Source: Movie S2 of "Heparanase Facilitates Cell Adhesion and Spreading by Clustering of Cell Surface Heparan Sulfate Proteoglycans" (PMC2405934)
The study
Heparanase is an enzyme that cuts heparan sulfate, a sugar chain carried by proteins on the cell surface and in the matrix. The authors ask whether heparanase, and a short peptide from its heparin-binding region (KKDC), affect cultured cells in ways that do not depend on the enzyme activity.

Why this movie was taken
It is the heparanase condition in a set of four; the others show a control scrambled peptide, the KKDC peptide, and KKDC with heparin. Rat C6 glioma cells were plated in a 6-well plate in complete medium, kept 20 hours in serum-free medium, then incubated with heparanase (1 µg/ml). Single panel, greyscale transmitted light (looks like phase contrast), no fluorescent marker. Fields were imaged every 10 min for 10 hours; the file has only 25 frames, so the interval between frames and the period covered are unsure. No clock or scale bar is seen in the two frames checked.

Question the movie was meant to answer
What happens to the shape and attachment of serum-starved C6 cells over time after heparanase is added?

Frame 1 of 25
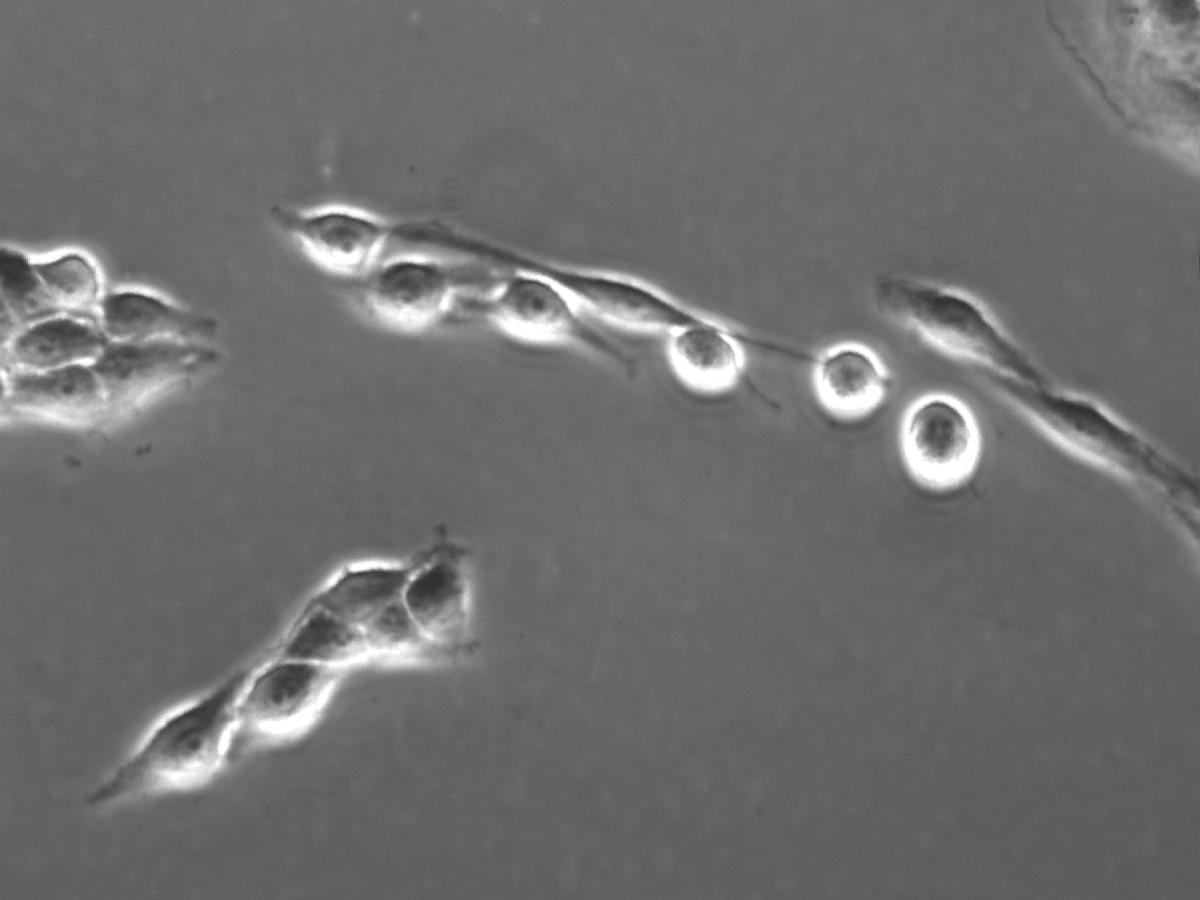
C6 glioma cells hold onto the dish through integrins, helped by syndecans, membrane proteins whose heparan sulfate chains bind matrix. In other adherent cells, clustered syndecans signal through PKC and Rac to drive actin-based spreading. Heparanase could act here by trimming those chains, or simply by binding and clustering them through its heparin-binding region, which is the non-enzymatic route this study tests. Twenty hours without serum removes growth factors and adhesive proteins such as fibronectin and vitronectin, so any gain in spreading should stand out.

At the start the cells are attached but mostly poorly spread. Many sit in compact islands and chains, their bodies thick enough to give bright phase halos, with short tapered tips at the island edges and few broad, flat lamellae. Along the upper chain, spindle-shaped cells extend long, thin processes, while several neighbours are nearly spherical and strongly refractile, so they probably have little contact with the substrate. Rounding for mitosis or early death could look the same in a single frame. One much flatter cell or group at the upper corner, with a wide thin margin, shows that this surface can support spreading. How long heparanase has already been present is unknown, so this is a starting reference rather than a proven untreated state.

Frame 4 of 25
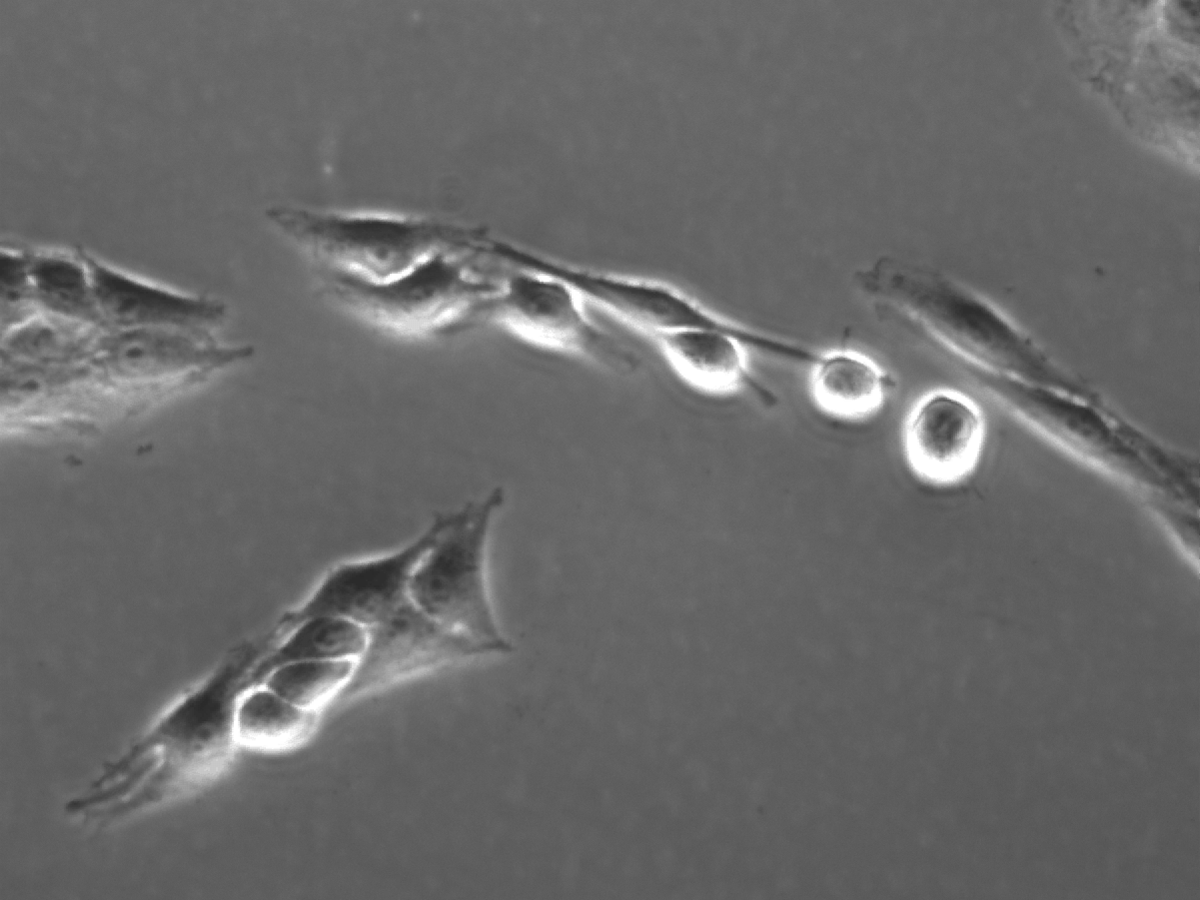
The C6 cells are flattening and gaining contact with the dish, but unevenly. In the left island, halos fade step by step, nuclei and nucleoli become visible through thinner bodies, and the tips advance as narrow protrusions. The free end of the lower island fans out into two anchored corners joined by an inward-curving edge, the shape expected when actomyosin tension pulls between adhesions. This probably reflects Rac-driven actin protrusion and new integrin adhesions, consistent with heparan sulfate-bound heparanase acting through syndecans. These frames cannot separate clustering from enzymatic trimming, or exclude a response to medium handling.

In the middle of the lower island, one cell rounds up and is then replaced by two compact cells, most likely a division, so starvation has not stopped every cell cycle.

The two isolated round cells in the upper chain neither spread nor divide. Their persistent halos argue that the flattening elsewhere is not a focus change, and make ordinary brief mitotic rounding less likely for them.

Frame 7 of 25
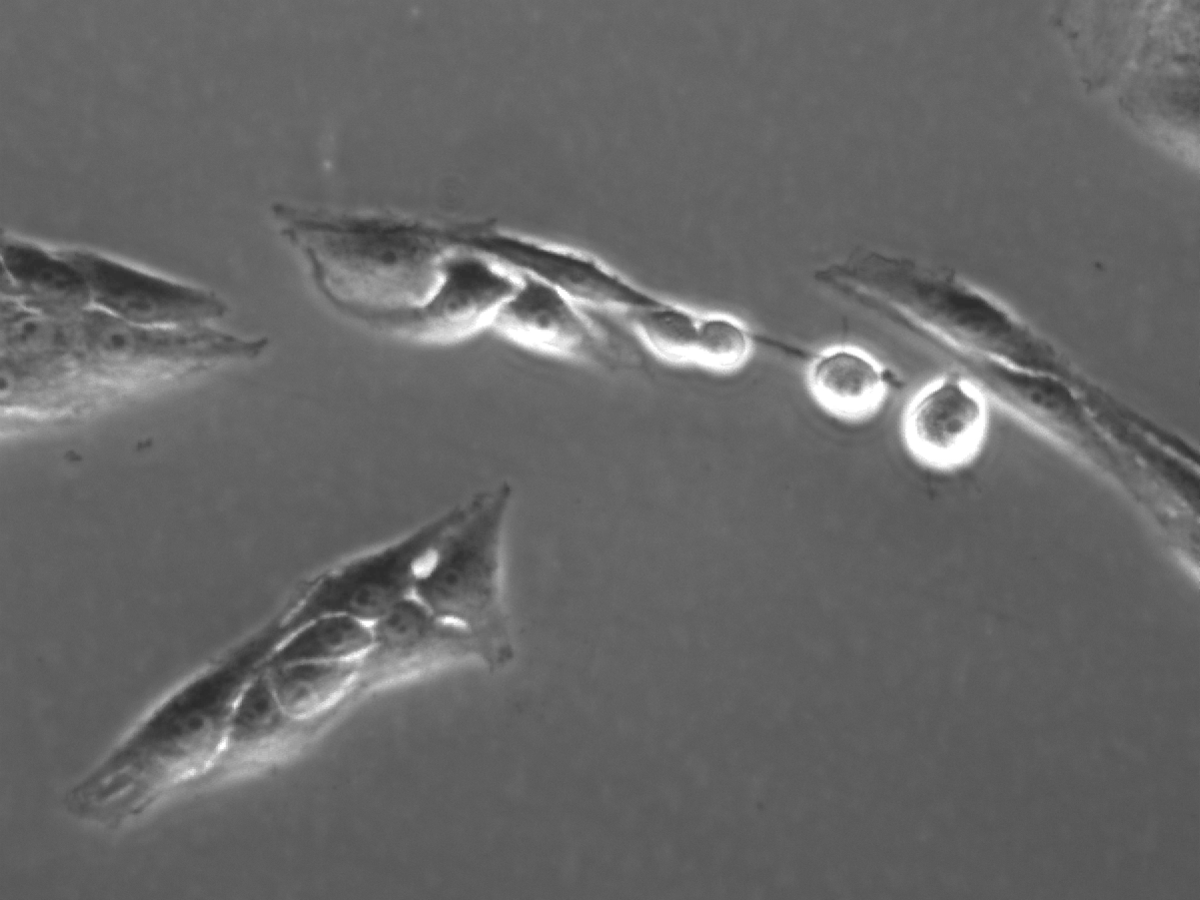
The C6 cells keep spreading, now by pushing out broad lamellae as well as narrow tips. At the free end of the upper chain, a tapered cell opens gradually into a thin sheet with a dark, probably ruffling rim; a neighbour's slender process lengthens and then fans out, and the right-hand chain advances behind a ruffled edge. This fits Rac-driven branched actin stabilised by new adhesions, though how heparanase might trigger it remains unresolved. In the lower island, bodies thin until several nuclei show, and one of the compact cells flattens within a single frame. Bright patches growing at its cell borders are probably small gaps or fluid pockets as neighbours pull apart, but raised membrane could look the same.

A teardrop cell in the upper chain withdraws its tail, becomes a sphere, then pinches into two: mitosis, with a temporary loss of spreading rather than failed adhesion. The two persistent round cells still do not spread, so the response remains uneven.

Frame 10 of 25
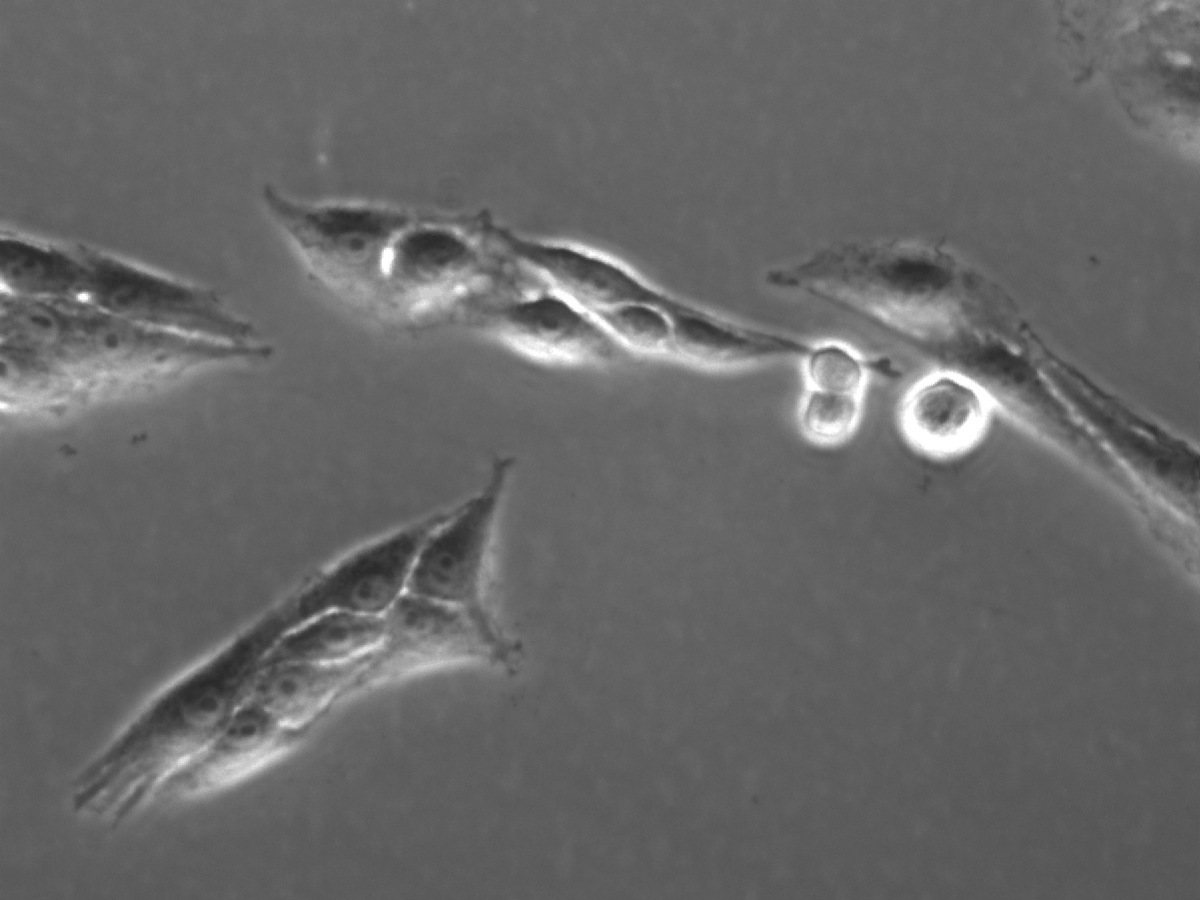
The C6 cells are now reshaping their contacts with the dish more than simply adding area. At the free end of the upper chain, the broad lamella pulls back to a pointed tip while the neighbour behind flattens and loses much of its halo. The leading cell of the right-hand chain keeps advancing, ruffling along its outer edge. Such exchange probably reflects local Rac-driven protrusion balanced by myosin contraction and adhesion turnover. In the lower island, the footprint grows by only a few percent and the bright patches collapse into thin borders, so the earlier gaps or fluid pockets were transient and did not mark lasting separation.

The recent daughters flatten within a frame; the outer one then elongates along the chain, while the inner one becomes a compact oval between its neighbours, so adhesion recovers fast but not equally in both. One persistent round cell becomes briefly angular, rounds again and pinches into two. The other dividing cells stayed round for about one frame, so its nine-frame rounding was probably weak attachment that ended in mitosis, although a slowed mitosis could look the same. Its neighbour remains round. None of this identifies heparanase as the cause of the divisions.

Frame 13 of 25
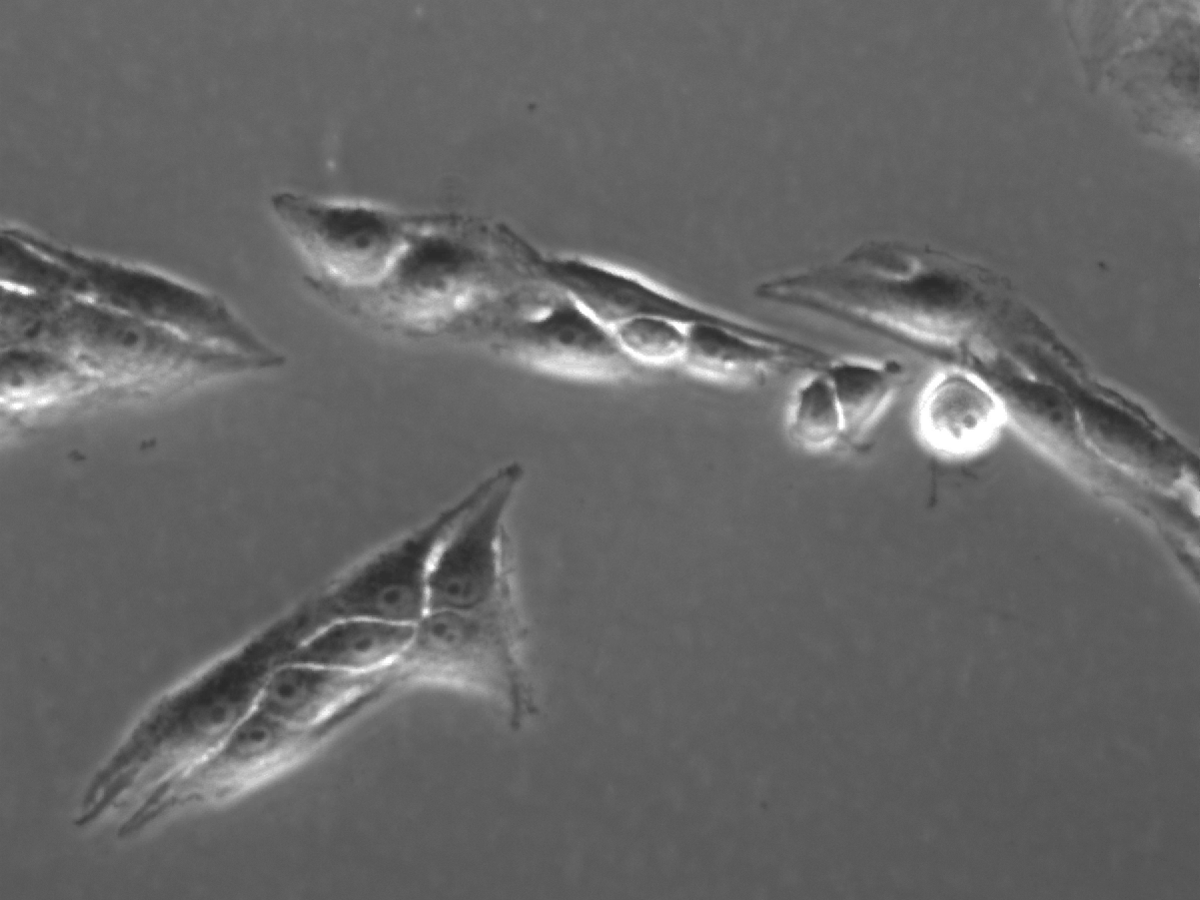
The two daughters of the formerly round C6 cell are re-establishing adhesion. The daughter farther from the chain first puts out a small tip, then becomes angular; its sister follows, and both are now darker and thinner, meeting along a bright border. The lineage can therefore attach, so the parent's long rounding probably reflected few or weak adhesions before it divided rather than a permanent defect. They recover more slowly than the outer daughter of the earlier pair, perhaps because they have fewer remaining anchors; that pair's inner daughter is still a compact, bright-edged oval.

The other round cell extends a thin process that lengthens early and then holds, but its halo stays strong: it can probe the dish without spreading its body. Delayed mitosis or poor adhesion both remain possible.

In the lower island, one anchored corner advances along the dish while the opposite corner holds, lengthening the inward-curved edge, as expected for new adhesions bearing actomyosin tension. The island's footprint grows by about a tenth. Bright seams return between its cells, so junctional loosening or raised membrane recurs rather than having simply ended. Most other cells only remodel their margins, suggesting that spreading is now mainly local.

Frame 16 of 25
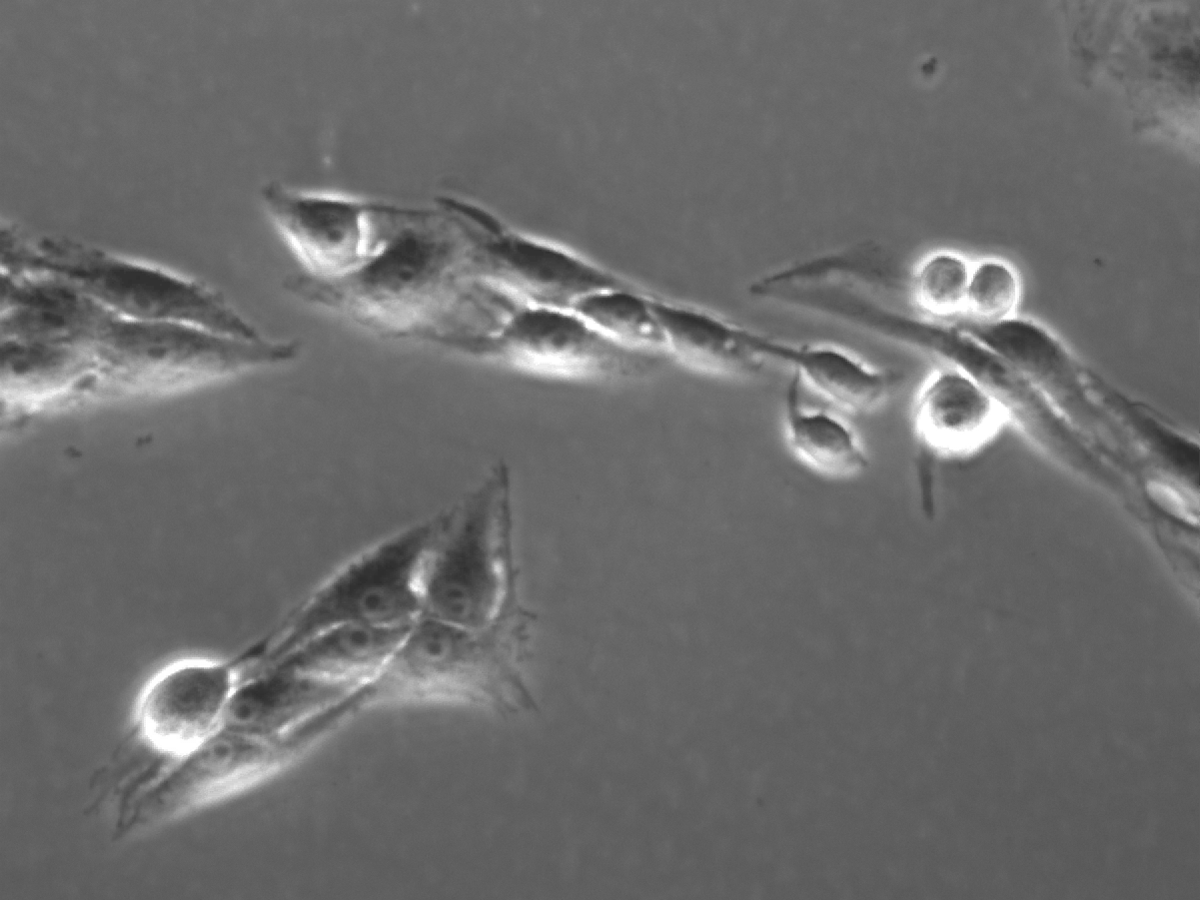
Two well-spread C6 cells give up their flattened shape, at least one of them to divide. The leading cell of the right-hand chain stays flat until the last step, then appears as two refractile spheres. Rounding and cleavage within one step suggest these frames are more than ten minutes apart. A flat, tapered sheet remains beside the daughters, either old lamella or a neighbour. At the outer end of the lower island, another cell balls up, leaving thin strands toward its former tips. These are probably retraction fibres, which in other cells keep integrin anchors through mitosis and guide respreading; it has not yet divided.

The daughters below the upper chain separate into small spindles joined by a thin strand, still haloed, so their recovery is partial. The persistent round cell's process thickens without body spreading; nucleus-like detail inside it favours poor adhesion over delayed mitosis. Growth in serum-free conditions continues, but this movie alone cannot credit heparanase.

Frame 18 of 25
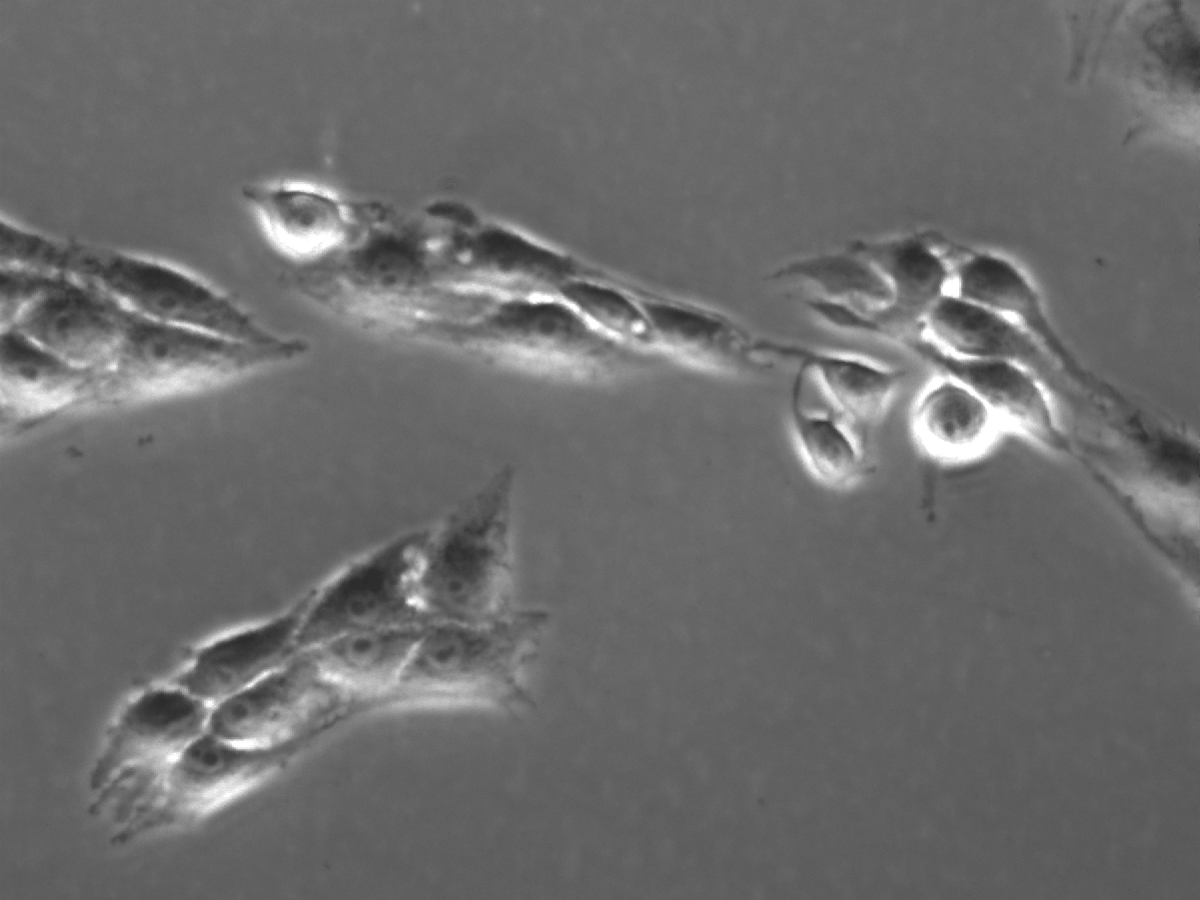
The C6 cells leave mitosis and regain adhesion quickly, while some neighbours contract. Both new daughters at the head of the right-hand chain lose most of their halo in one step, one with small surface projections, and then part across a bright gap. The balled-up cell of the lower island is replaced just as fast by two flattened cells, so it very probably divided. The outer daughter sits where the strands converged, and that end now has a fringed, finger-like margin, consistent with respreading along retained anchors; its sister stretches along the island's edge instead.

Behind the right-hand daughters, two elongated cells shorten into plump bodies and their forward processes draw back, probably through myosin contraction and adhesion release, although crowding may contribute. The upper chain's leading cell also rounds while its tip stays attached; early mitosis or simple contraction would both fit.

The persistent round cell remains unspread, its process thinner. Spreading is therefore reversible and cell-specific, and rapid recovery after division cannot by itself be credited to heparanase.

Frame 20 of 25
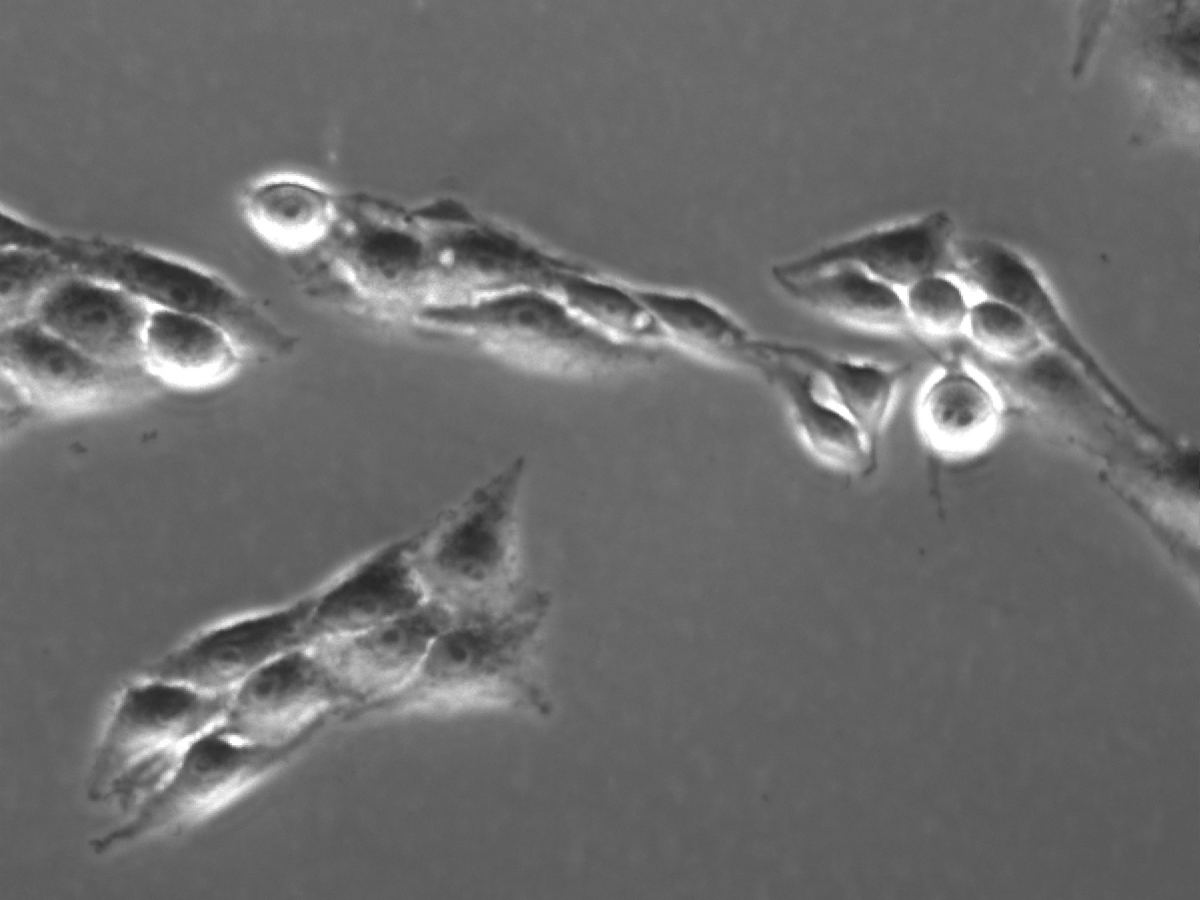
The C6 cells keep switching between spreading and rounding. At the head of the right-hand chain, the cells that had contracted first re-elongate into slender forms, so that shortening was brief. Then two compact, similar-sized cells appear where one plump elongated cell lay. This is perhaps another division, but no rounding was caught and other cells overlap here, so rearrangement of two neighbours would also fit. The cell behind them thins into a pale sheet as its forward process withdraws.

In the left island, a flat cell at the leading end balls up in one step while its neighbour keeps the pointed tip. This is probably mitotic entry, though contraction is possible. The upper chain's leading cell gives up its anchored tip, but a nucleus-like outline with a central spot favours contraction or early mitosis over metaphase.

The lower island gains a little more footprint: the cell beside the recent daughters, not one of them, extends a long tip, and the bright seam near the far end shrinks. The persistent round cell still fails to spread, its process fainter. Adhesion gains are therefore not held uniformly under heparanase.

